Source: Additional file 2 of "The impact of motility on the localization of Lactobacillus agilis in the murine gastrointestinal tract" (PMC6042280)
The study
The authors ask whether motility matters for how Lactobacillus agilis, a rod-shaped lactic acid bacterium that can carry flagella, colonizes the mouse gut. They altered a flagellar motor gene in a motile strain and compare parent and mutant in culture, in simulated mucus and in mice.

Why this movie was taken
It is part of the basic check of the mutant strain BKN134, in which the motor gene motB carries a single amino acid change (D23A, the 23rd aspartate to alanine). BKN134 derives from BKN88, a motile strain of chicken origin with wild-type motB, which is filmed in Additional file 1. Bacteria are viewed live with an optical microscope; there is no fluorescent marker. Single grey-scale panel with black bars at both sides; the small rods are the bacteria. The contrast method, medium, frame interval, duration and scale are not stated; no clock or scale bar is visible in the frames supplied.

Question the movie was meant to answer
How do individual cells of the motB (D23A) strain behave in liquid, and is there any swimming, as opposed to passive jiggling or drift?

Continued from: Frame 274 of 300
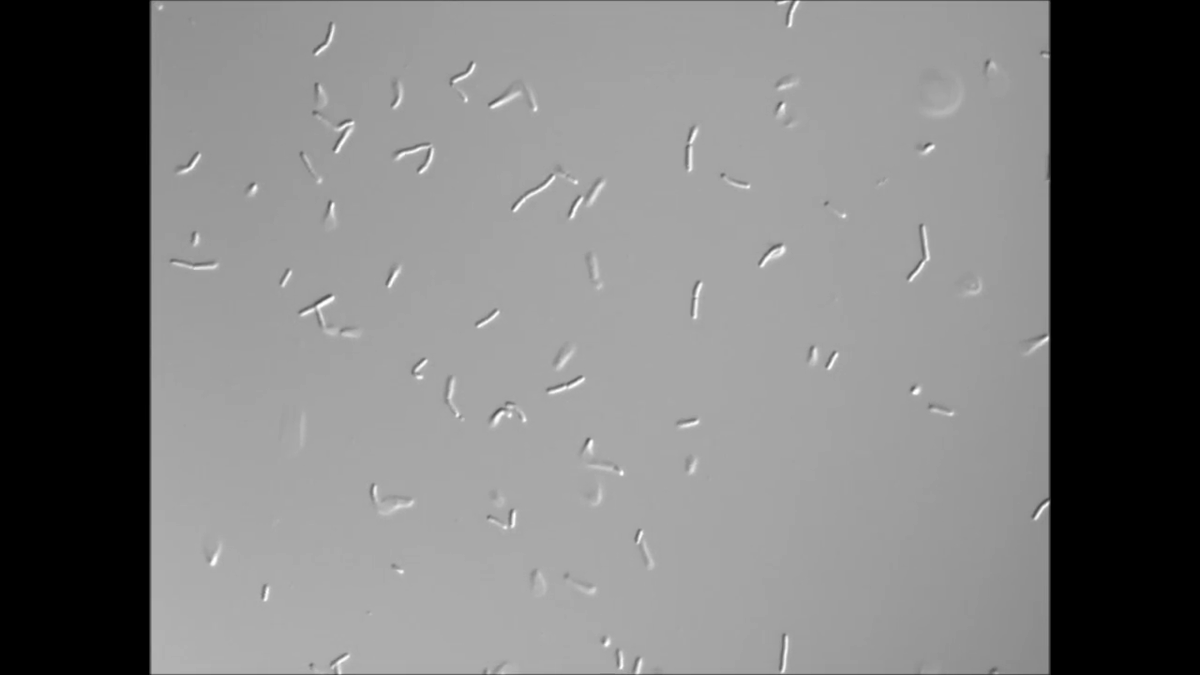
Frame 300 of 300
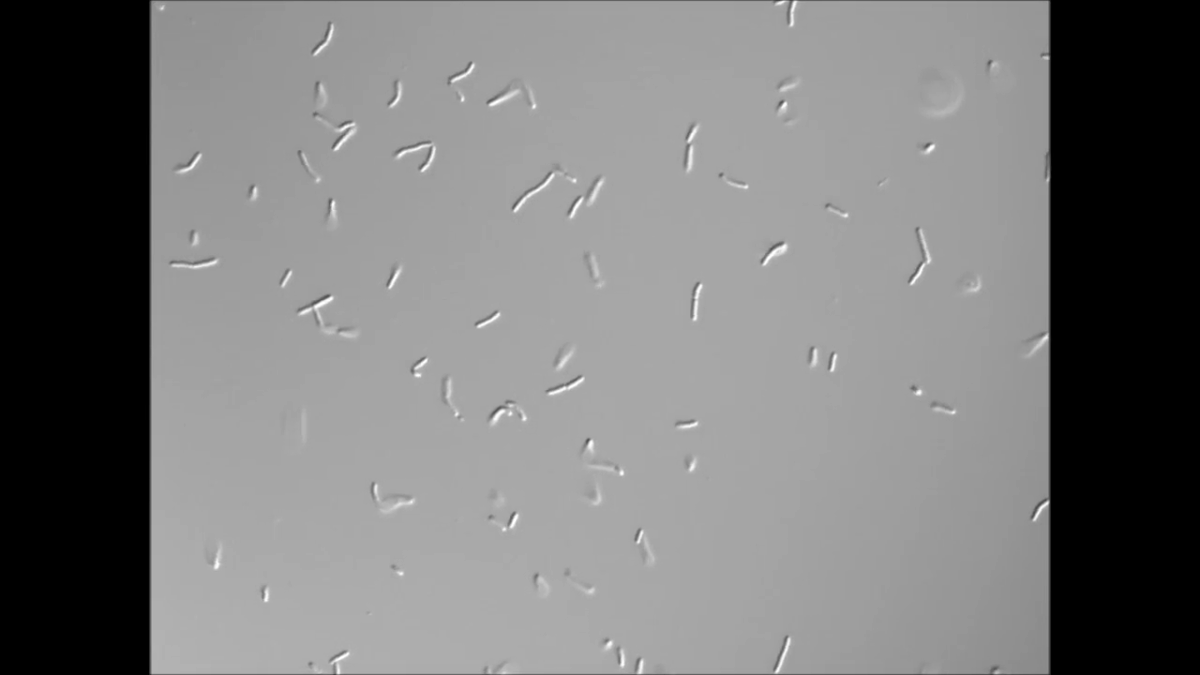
BKN134 cells end the movie as they began it, shaken by thermal forces but not swimming. The rod left of centre whose slight creep I flagged does not continue along its axis; its blurred upper end sharpens instead, so tipping and diffusion explain it and thrust looks unlikely. A longer rod at the bottom edge swings from nearly upright to a clear slope, with only a small shift of its midpoint. This shows that at least some longer cells are free to turn. In the upper right, a rod visible mainly at its ends sharpens along its length, and of two neighbours below it, one sharpens while the other steepens.

The upper of the two long rods at right swings again, deepening the kink while the poles stay in contact.

Across the movie, no cell I could follow made a run, whereas many parent cells in Additional file 1 swim across the field. That fits stators without proton-driven torque. Linking it firmly to D23A still needs the mutation reversed or complemented, and ruling out missing flagella needs them imaged directly.

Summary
A flagellated bacterium swims when MotA/MotB stators use ion flow, usually of protons, to turn its flagella. D23A probably removes the MotB residue that carries the proton; the matching change in Bacillus subtilis, D24A, gives a MotB that cannot replace the normal protein [PMC3963450]. BKN134 should therefore have unpowered motors. Throughout frames 1–300, the cells behave like passive rods. Short ones turn and tip most, often reversing: the rod near the lower right tips by frame 93, and the small rod at lower left goes nearly end-on by frame 190 and recovers by 216. Longer rods and chains mostly keep their heading, as their higher rotational drag predicts. Pairs flex at the shared pole. The lower-centre pair is bent at frame 1, nearly straight at 159 and kinked at 244 and 300.

Weak drift adds to this diffusion. By frame 300, about three quarters of the tracked cells have edged toward the top whatever their heading, and the average shift is about a fifth of a body length. A few specks and one short rod have not moved at all, so the drift is in the liquid, not the stage. I saw no separate phases of behaviour.

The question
BKN134 cells rotate, tip, flex and drift slightly, and none I could follow swims. Nearly all end within about a body length of where they started. Over 10 frames a typical cell shifts by only about 3 percent of its length, and slightly more along its axis than across it, as a passive rod should. Freely turning cells stay near their places (frames 93, 159, 216 and 244), so attachment does not explain the whole result. The one possible axial creep, at frame 274, did not continue by 300.

The parent BKN88, in Additional file 1, gives the contrast: its fast cells cover a body length in about 13 frames and cross much of the field, although some of its cells also stay put. Cells look the same size in both films, and the same frame rate is likely but not stated. Parent-like swimming is therefore clearly absent here, in line with a later description of BKN134 as non-motile [PMC10511705]. Rare or very slow propulsion is excluded less firmly. The comparison supports D23A as the cause but does not prove it; that needs complementation and flagellar imaging.

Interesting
1. Daughter junctions probably flex and rebend without separating, as in the lower-centre pair. A small remaining wall link may act as a hinge. I am confident of the flexing, less of its cause. Wall staining, electron microscopy and mutants in wall-cleaving hydrolases could test it.

2. End-to-end contacts are both lost and made. Two short rods right of centre touch at frame 1, have a clear gap by 93 and stand nearly parallel by 244 and 300. Two long rods at right do the opposite: their facing poles begin about a third of a rod length apart, nearly meet by 93, touch by 121 and stay close. End-to-end contact alone is therefore weak evidence of recent division. The gaps are clear; whether thin tethers or mere neighbours are involved is not. Three-dimensional tracking with a membrane dye would decide.

3. One short rod at left neither moves nor turns beside freely wobbling cells, and a tilted cell at lower left keeps one end sharp and the other blurred. Adhesion along the side or at a pole could explain them, perhaps through flagella or surface proteins. I am confident the first is held and unsure about the second. Gentle flow, coated glass and a strain lacking flagella could test this.

